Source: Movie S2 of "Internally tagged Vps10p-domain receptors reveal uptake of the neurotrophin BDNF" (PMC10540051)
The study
The authors build versions of all Vps10p-domain receptors (Sortilin, SorLA, SorCS1-3) with a fluorescent tag inside the luminal/extracellular part instead of at an end, and test where they localize and how they behave in fixed and living cells.

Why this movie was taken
It is one of a series pairing each tagged receptor with the same endosome marker. COS7 cells were transfected with SorLA-tdTomato (magenta; tag placed directly after the Vps10p domain) and GFP-Rab5 (green; Rab5 is an early endosomal protein). Live confocal imaging at 37 °C and 5% CO2. After a title card there are four panels: top left GFP-Rab5 alone in grey, top right SorLA-tdTomato alone in grey, bottom left the merge with a boxed area, bottom right apparently that box enlarged. Overlap of the two colours appears white. The caption gives recording at 2.16 frames per s and playback at 2; the title card says 1 movie s is 1.08 s, which does not quite agree. No running clock is visible. Scale bar 10 µm according to the caption.

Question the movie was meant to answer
Where are SorLA and Rab5 in living cells, and how do their signals move relative to each other over time?

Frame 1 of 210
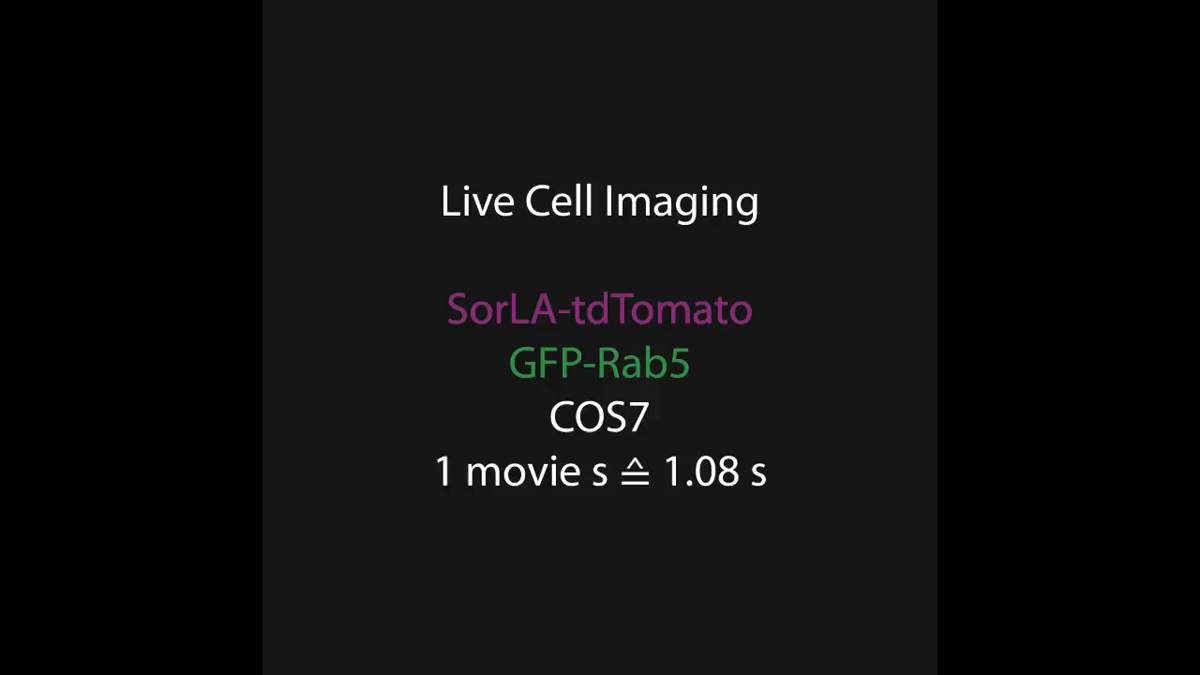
The system is the endosomal sorting machinery of COS7 cells, flat fibroblast-like kidney cells whose thin periphery makes single endosomes easy to follow. SorLA is a type I membrane receptor; other work shows that it binds cargo such as APP through its luminal domains, while its short cytoplasmic tail engages adaptors including AP-1, GGAs and retromer, so it cycles between the trans-Golgi network, endosomes and, for a minor fraction, the cell surface. Rab5 is a small GTPase that in its GTP-bound form sits on the cytosolic face of early endosomes, recruiting effectors that drive tethering, fusion and PI3P production. The two labels therefore lie on opposite sides of the membrane: tdTomato in the lumen beside the Vps10p domain, GFP in the cytosol. Shared, co-moving signal would place the receptor in Rab5-positive compartments, though not prove direct binding; SorLA without Rab5 could be Golgi, recycling or transport carriers. Overexpressed Rab5 can enlarge endosomes, which will matter when judging their size.

The cells' state cannot be read yet, because this frame is only a title card naming the constructs and cell line. The roughly second-scale timing suits vesicle motility and brief contacts, probably not a full receptor cycle.

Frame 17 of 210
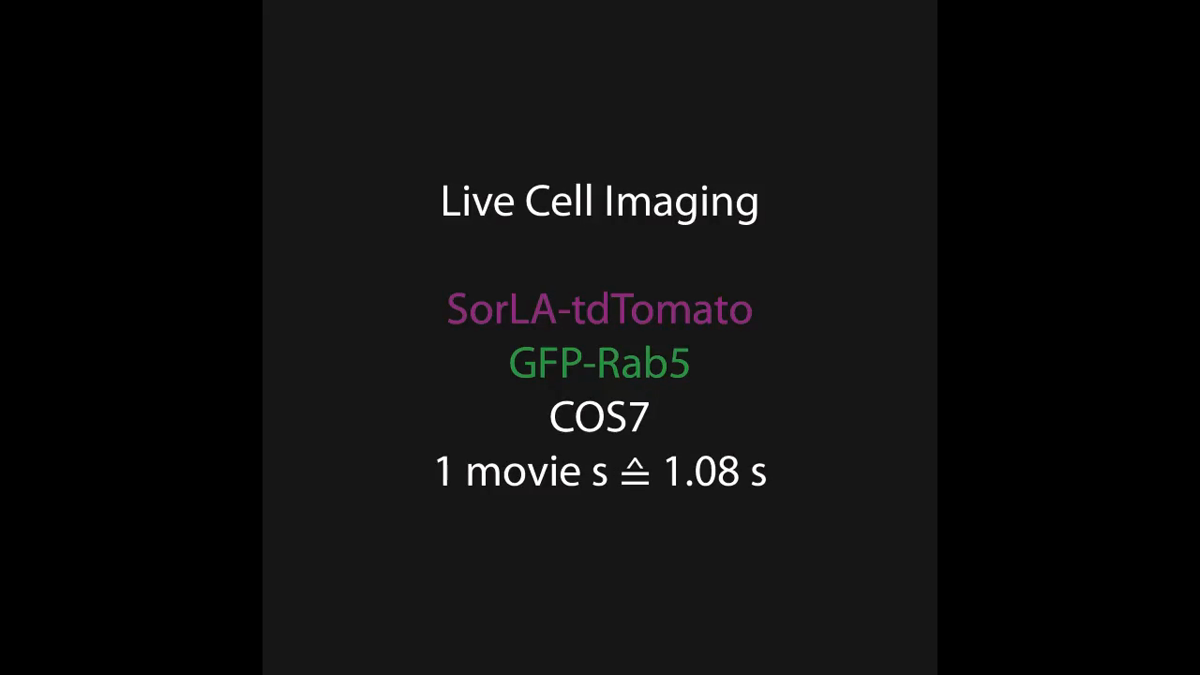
The COS7 cells have not come into view yet: the title card is still showing, so neither SorLA nor Rab5 can be placed in the cell or followed, and this interval says nothing about endosome behaviour. No biological time can be counted from it either, because the card is not part of the recording.

When the cells appear, co-movement will be the more telling test. In a flat cell crowded with endosomes, two separate carriers can overlap by chance in a single confocal frame, but they are unlikely to keep the same path through several changes of speed or direction. SorLA and Rab5 that travel together would therefore probably share one endosome, whereas signals that touch and then part could be a passing encounter, a brief docking, or a SorLA carrier leaving a Rab5 endosome.

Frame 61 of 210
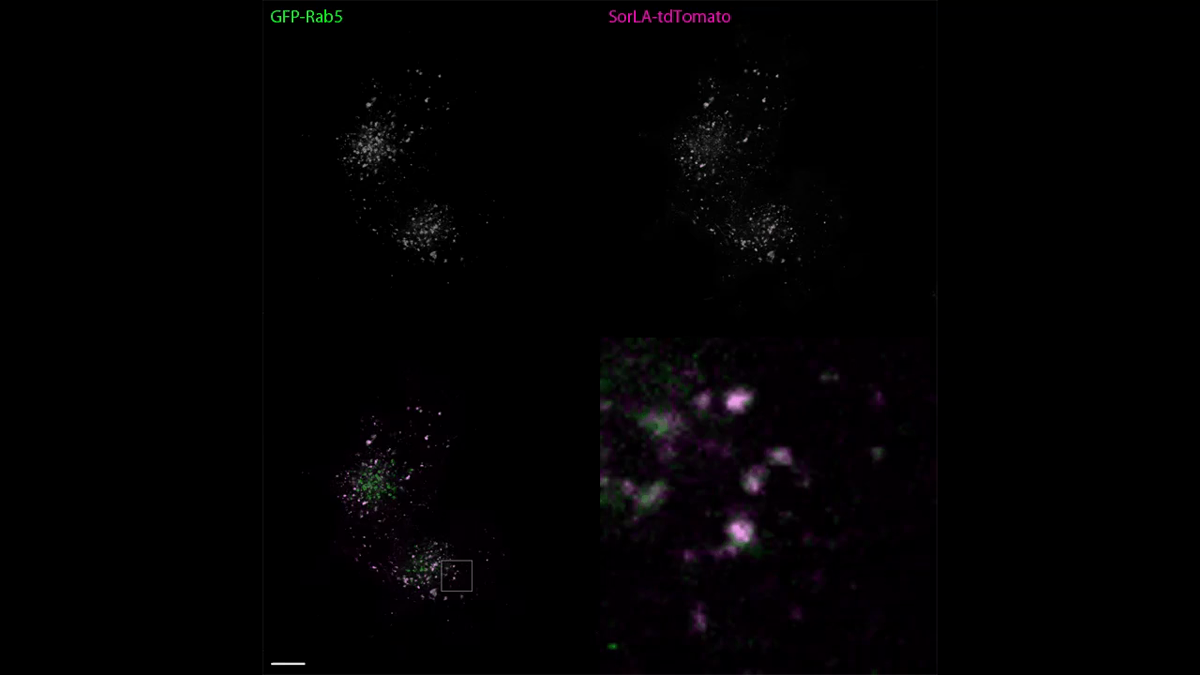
SorLA sits largely in early endosomes here. Two clusters of puncta, probably two neighbouring COS7 cells, carry both labels: about 84% of Rab5 puncta also hold SorLA and about 91% of SorLA puncta hold Rab5, against roughly 24% if one label is displaced by a few micrometres. Density alone therefore cannot explain the overlap. In the enlarged region the brightest endosomes have SorLA and Rab5 on the same spot, as expected if receptor has accumulated in a Rab5-coated endosome. They measure roughly 0.4 to 0.6 µm, so Rab5 overexpression has not grossly swollen them.

The mix varies between compartments. Rab5 is richest relative to SorLA in the crowded cluster centres, most strongly in one cell, where central SorLA is a fine haze; some endosomes there probably hold little receptor, though display scaling sets the apparent balance. That cell shows no compact SorLA body. The other, nearer the enlarged region, has a bright elongated one, about 3 µm long, at its centre with some Rab5 on it: clustered endosomes or Golgi-associated membrane, which no Golgi marker can settle. A few faint spots show SorLA with little Rab5 and could be recycling or Golgi-derived carriers. With only one frame of cells, shared movement is still untested.

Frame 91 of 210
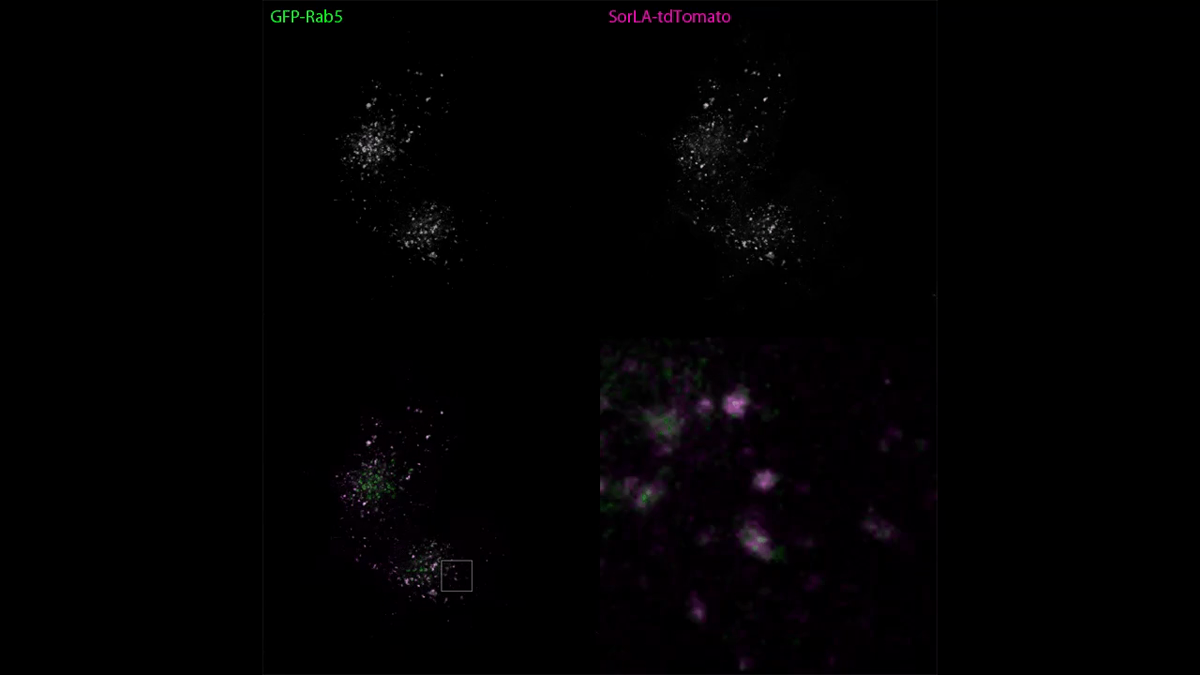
SorLA stays with Rab5 on several peripheral endosomes over about one second, which makes chance overlap in a single frame less likely. In the enlarged region the uppermost bright endosome stays almost fixed and the middle one creeps about 0.3 µm, as expected of endosomes tethered or paused between runs. The cluster centres also hold their arrangement.

Other carriers are mobile. One of two adjoining double-positive endosomes leaves its partner, and an elongated structure carrying both labels appears about 2.1 µm further toward the cell edge. By the end, a much dimmer double-positive body lies another 1.1 µm out on nearly the same line. Stretching along this line suggests one departing endosome running outward, probably on a microtubule, at about 4 µm/s and then slowing; bursts of Rab5 endosomes up to about 8 µm/s are known from other cells (PMC3167862). A newcomer from another focal plane is still possible, because no image catches it in between.

The lowest bright endosome moves about 0.5 µm and becomes elongated outward, with a Rab5-rich, SorLA-poor patch persisting at its leading edge. This could be a distinct membrane domain or a docked second endosome; no fusion or fission is resolved.

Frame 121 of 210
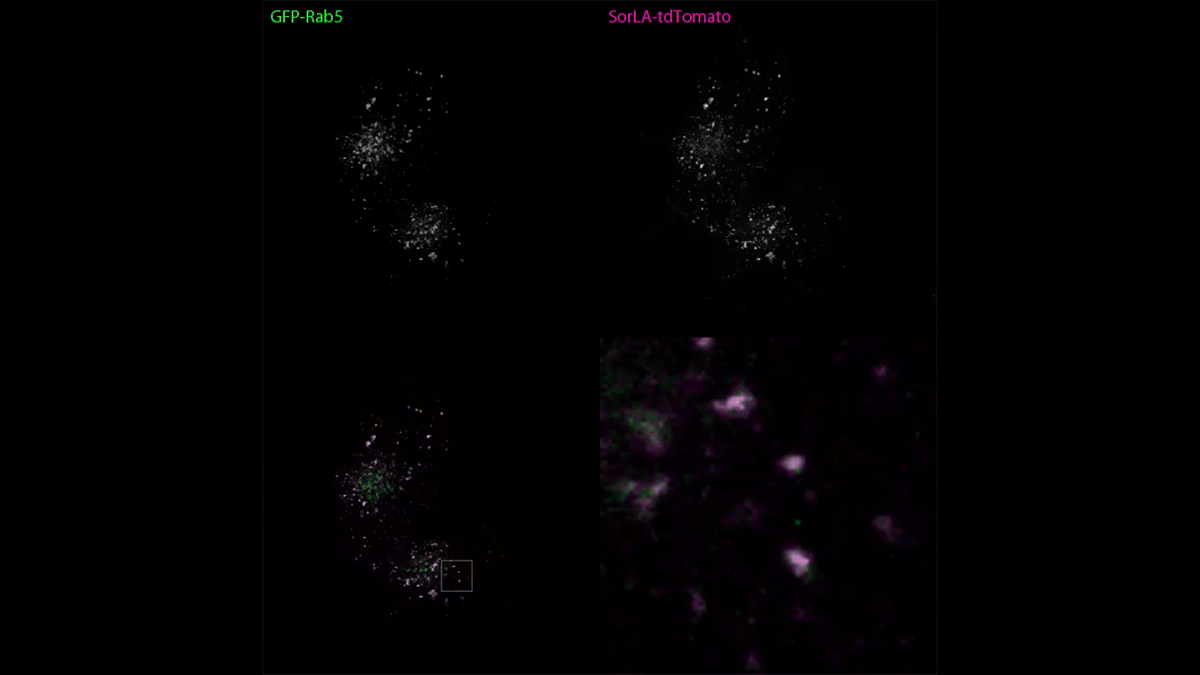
SorLA and Rab5 now travel together, the stronger test of a shared compartment. In the enlarged region, the middle and lower double-positive endosomes shift away from the crowded cluster, roughly 0.9 and 1.2 µm over about a second. Most of this comes in the first half-second, when the lower one covers 1.0 µm, and both labels remain on each endosome. The uppermost endosome stays put and the cells as a whole do not shift, so this is not cell drift. Speeds near 2 µm/s and uneven steps fit brief microtubule-motor pulls between tethered pauses, though the motor cannot be identified.

The Rab5-rich patch follows the lower endosome at its outer edge throughout the run, then dims without vanishing. It is therefore probably an attached domain or docked partner rather than a passing neighbour; the dimming may be rotation or a small change of focus.

The uppermost bright endosome gains an arm as a small SorLA-rich carrier closes the gap and joins it. Rab5 effectors promote such tethering and homotypic fusion in other work, but docking, fusion and a retracting tubule cannot be separated here.

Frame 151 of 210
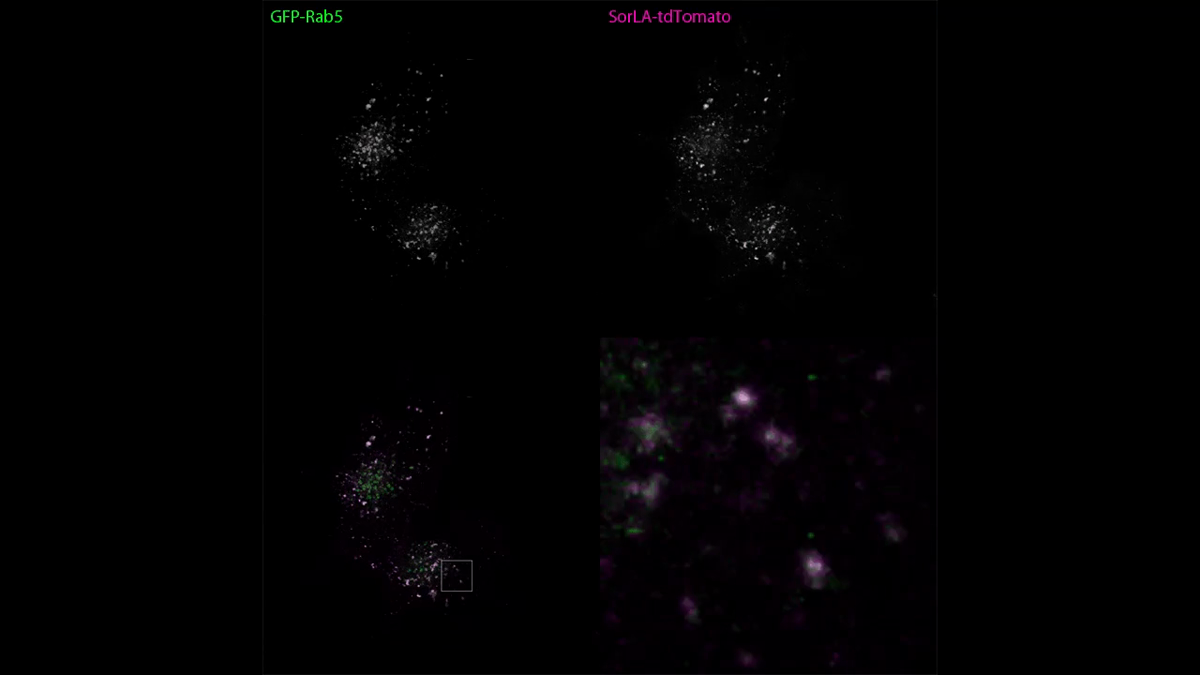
SorLA and Rab5 stay together through a change of direction, strengthening the case that they share endosomes. In the enlarged region, the middle double-positive endosome, which had earlier moved outward, turns sharply and travels about 0.8 µm toward the uppermost one in two similar steps, while the lower endosome creeps roughly 0.5 µm further out, mostly late. The middle endosome turns by about a right angle rather than retracing its path, so it may have changed microtubule or been pulled by a competing motor; short steps of this size can also occur without microtubules (PMC3167862). Such independent steps cannot come from flow of the whole cytoplasm.

The endosomes also change shape. The middle one broadens into two dimmer lobes that both carry SorLA and Rab5, while the uppermost becomes compact as its arm weakens into a faint side lobe. These could be tubules or a docked partner slipping away, but rotation or a focus shift fits too, and neither fission nor completed fusion is shown.

The Rab5-rich patch on the lower endosome is strong midway and fainter at the end but still at its outer edge, which argues against a merger. The cluster centres keep their Rab5-rich arrangement.

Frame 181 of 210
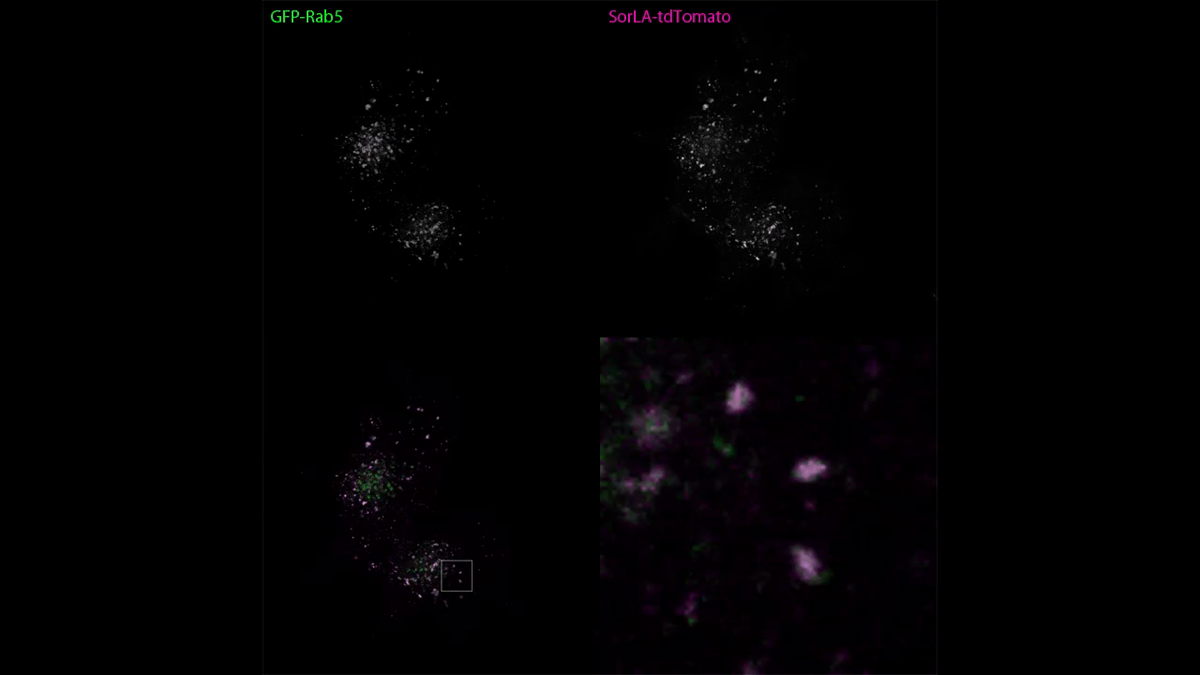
SorLA and Rab5 follow the middle endosome through a true reversal, strong support for a shared compartment. It runs outward again about 1.2 µm, nearly all within the first half-second and so near 2 µm/s, then almost stops, while the lower endosome shifts back about 0.4 µm early and then slows. Both carry both labels, consistent with brief opposing motor pulls between pauses. The middle endosome's two dim lobes become one compact, brighter body, so their earlier separation was probably a transient shape, a change of focus or a brief contact rather than lasting fission.

Midway, a faint strand about 0.6 µm long extends from the side of the middle endosome, carrying SorLA but almost no Rab5. By the end it is gone and a small SorLA-rich speck lies about 1 µm from the endosome on the same side. This is what a receptor-containing tubule shedding a carrier would look like, but the break itself is not captured and a passing carrier is possible.

The uppermost endosome dims, then rounds up as its side lobe disappears, by retraction, merger or loss of focus. A Rab5-rich, SorLA-poor structure now lies about 1.3 µm away, of unknown origin.

The Rab5-rich patch again marks the lower endosome's outer edge, favouring a persistent domain or docked partner. The three endosomes keep nearly the same balance of labels; a slow decline of Rab5 signal across both cells, with SorLA steady, is probably mild GFP bleaching.

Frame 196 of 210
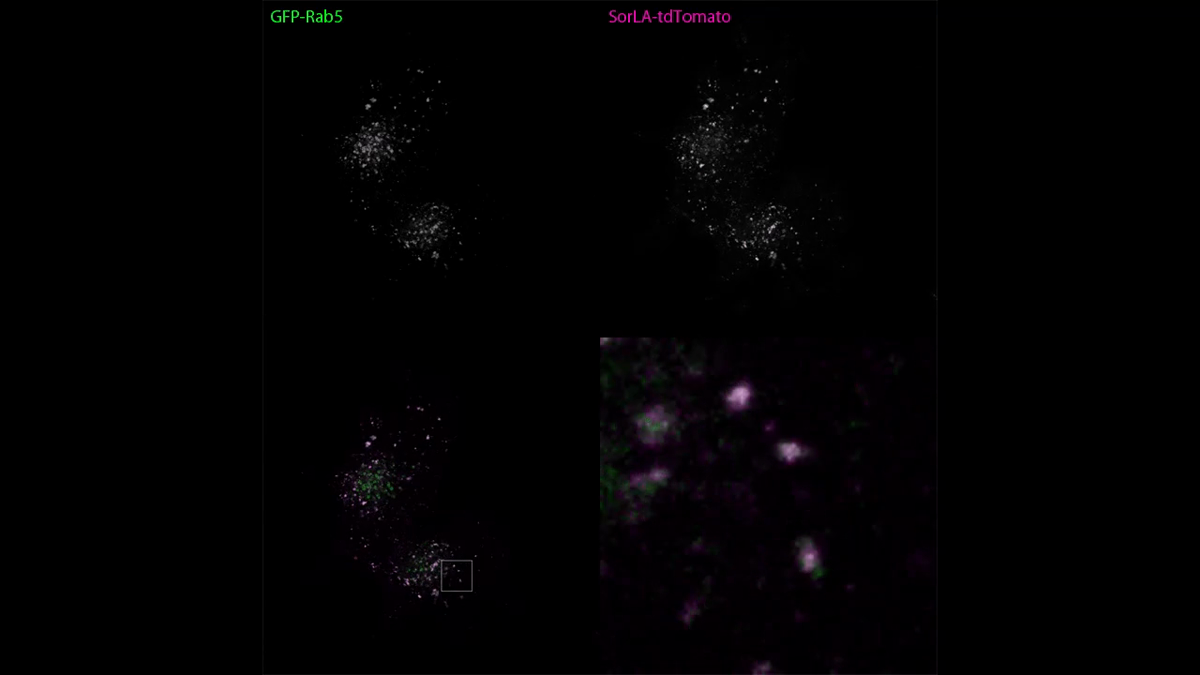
SorLA and Rab5 follow the middle endosome through another reversal: within about half a second it moves about 0.7 µm back along the line of its last outward run, toward the uppermost endosome, which stays put, while the lower one shifts only about 0.2 µm. Retracing one straight line fits an endosome shuttling along a microtubule with alternating or competing motors, and repeated joint turns make chance overlap very unlikely. Reconstituted vesicles carrying both dynein and a kinesin reverse in this way without any regulator (PMC10662051).

The lower endosome keeps its Rab5-rich, SorLA-poor patch, now sharper at its outer edge, so a lasting domain or docked partner remains the best reading. The isolated Rab5-rich structure near the uppermost endosome is gone, more likely by leaving the focal plane or moving away than by fusing, since no contact is seen.

A faint SorLA-rich speck now lies between the upper two endosomes. It is more than 2 µm from where the earlier speck was, so it is probably a different carrier, and it neither supports nor weakens budding from the middle endosome.

The Rab5 signal over both cells is now about 11% below its first level while SorLA is unchanged. Mild GFP bleaching therefore fits, and it does not alter which endosomes carry both labels.

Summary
SorLA is a membrane sorting receptor that other work places in a cycle between the Golgi, endosomes and cell surface (PMC5357279); Rab5 marks and organises early endosomes from their cytosolic face. In these COS7 cells most SorLA puncta carry Rab5, and the brighter ones lie in endosomes scattered around two crowded, Rab5-rich clusters. Cells appear at frame 61, and only ten recorded images follow, each held for 15 frames. At the caption's 2.16 images per second they span about 4 s (about 5 s by the title card), so each step is roughly half a second. From 61 to 91 the uppermost endosome in the enlarged region held still, the lower one began to stretch and move, and a neighbouring carrier probably ran outward. By 121 the middle and lower endosomes had shifted outward by about 0.9 and 1.2 µm. The middle one turned sharply by 151, ran back outward by 181 and reversed again by 196, while the uppermost stayed almost fixed, which rules out cell drift. Steps of up to 1 µm in half a second probably reflect microtubule motors working against tethers. Endosomes changed shape, and a SorLA-only strand on the middle one was followed by a separate speck, but no fission or completed fusion was resolved, and the overall distribution barely changed.

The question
SorLA and Rab5 share most visible endosomes and move together on those that can be followed, so the movie answers the question well for them. Throughout, about 82 to 88% of Rab5 puncta carry SorLA and 83 to 92% of SorLA puncta carry Rab5, against roughly a quarter when one label is displaced. In the same series' SorCS1b movie, described as showing no cotransport, the same test gives only about 30 to 55%. Frames 121, 151, 181 and 196 show both labels staying on the middle endosome through repeated turns, which chance crossing would hardly produce. Overlap is incomplete: Rab5 is relatively richer in the cluster centres and some small SorLA carriers show little Rab5. Only a few endosomes could be followed, and their identity across half-second gaps is inferred. Both proteins are overexpressed, and co-movement shows a shared compartment rather than direct binding.

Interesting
First, the lower endosome carries a Rab5-rich, SorLA-poor patch at its outer edge in all ten images, although the endosome moves about 2 µm. It could be a Rab5 membrane domain or a docked second endosome. I am confident it persists, since neighbours lack a matching offset, but unsure what it is. Super-resolution imaging or correlative electron microscopy could decide.

Second, Rab5 outweighs SorLA toward the cluster centres, strongly in one cell and mildly in the other, where a bright SorLA body also lies at the centre. Receptor may leave, or never reach, some central endosomes, but excess Rab5 or display scaling could mimic this. My confidence is moderate; endogenous tagging, swapped fluorophores and ratio measurements against distance from the nucleus would test it.

Third, neighbouring double-positive endosomes behave differently: one stays anchored, one shuttles along a line yet ends about 1.3 µm from its start, and one makes a lasting outward shift of about 2 µm. Local tethers or motor balance may differ between them. Three endosomes are few; tracking many, with nocodazole or dynein inhibition, would test the cause.

Fourth, between 166 and 181 the middle endosome's SorLA-only strand gave way to a SorLA-rich speck about 1 µm away. This could be receptor leaving in a tubule that lacks Rab5, but it is a single faint case; faster imaging with a retromer marker would test it.

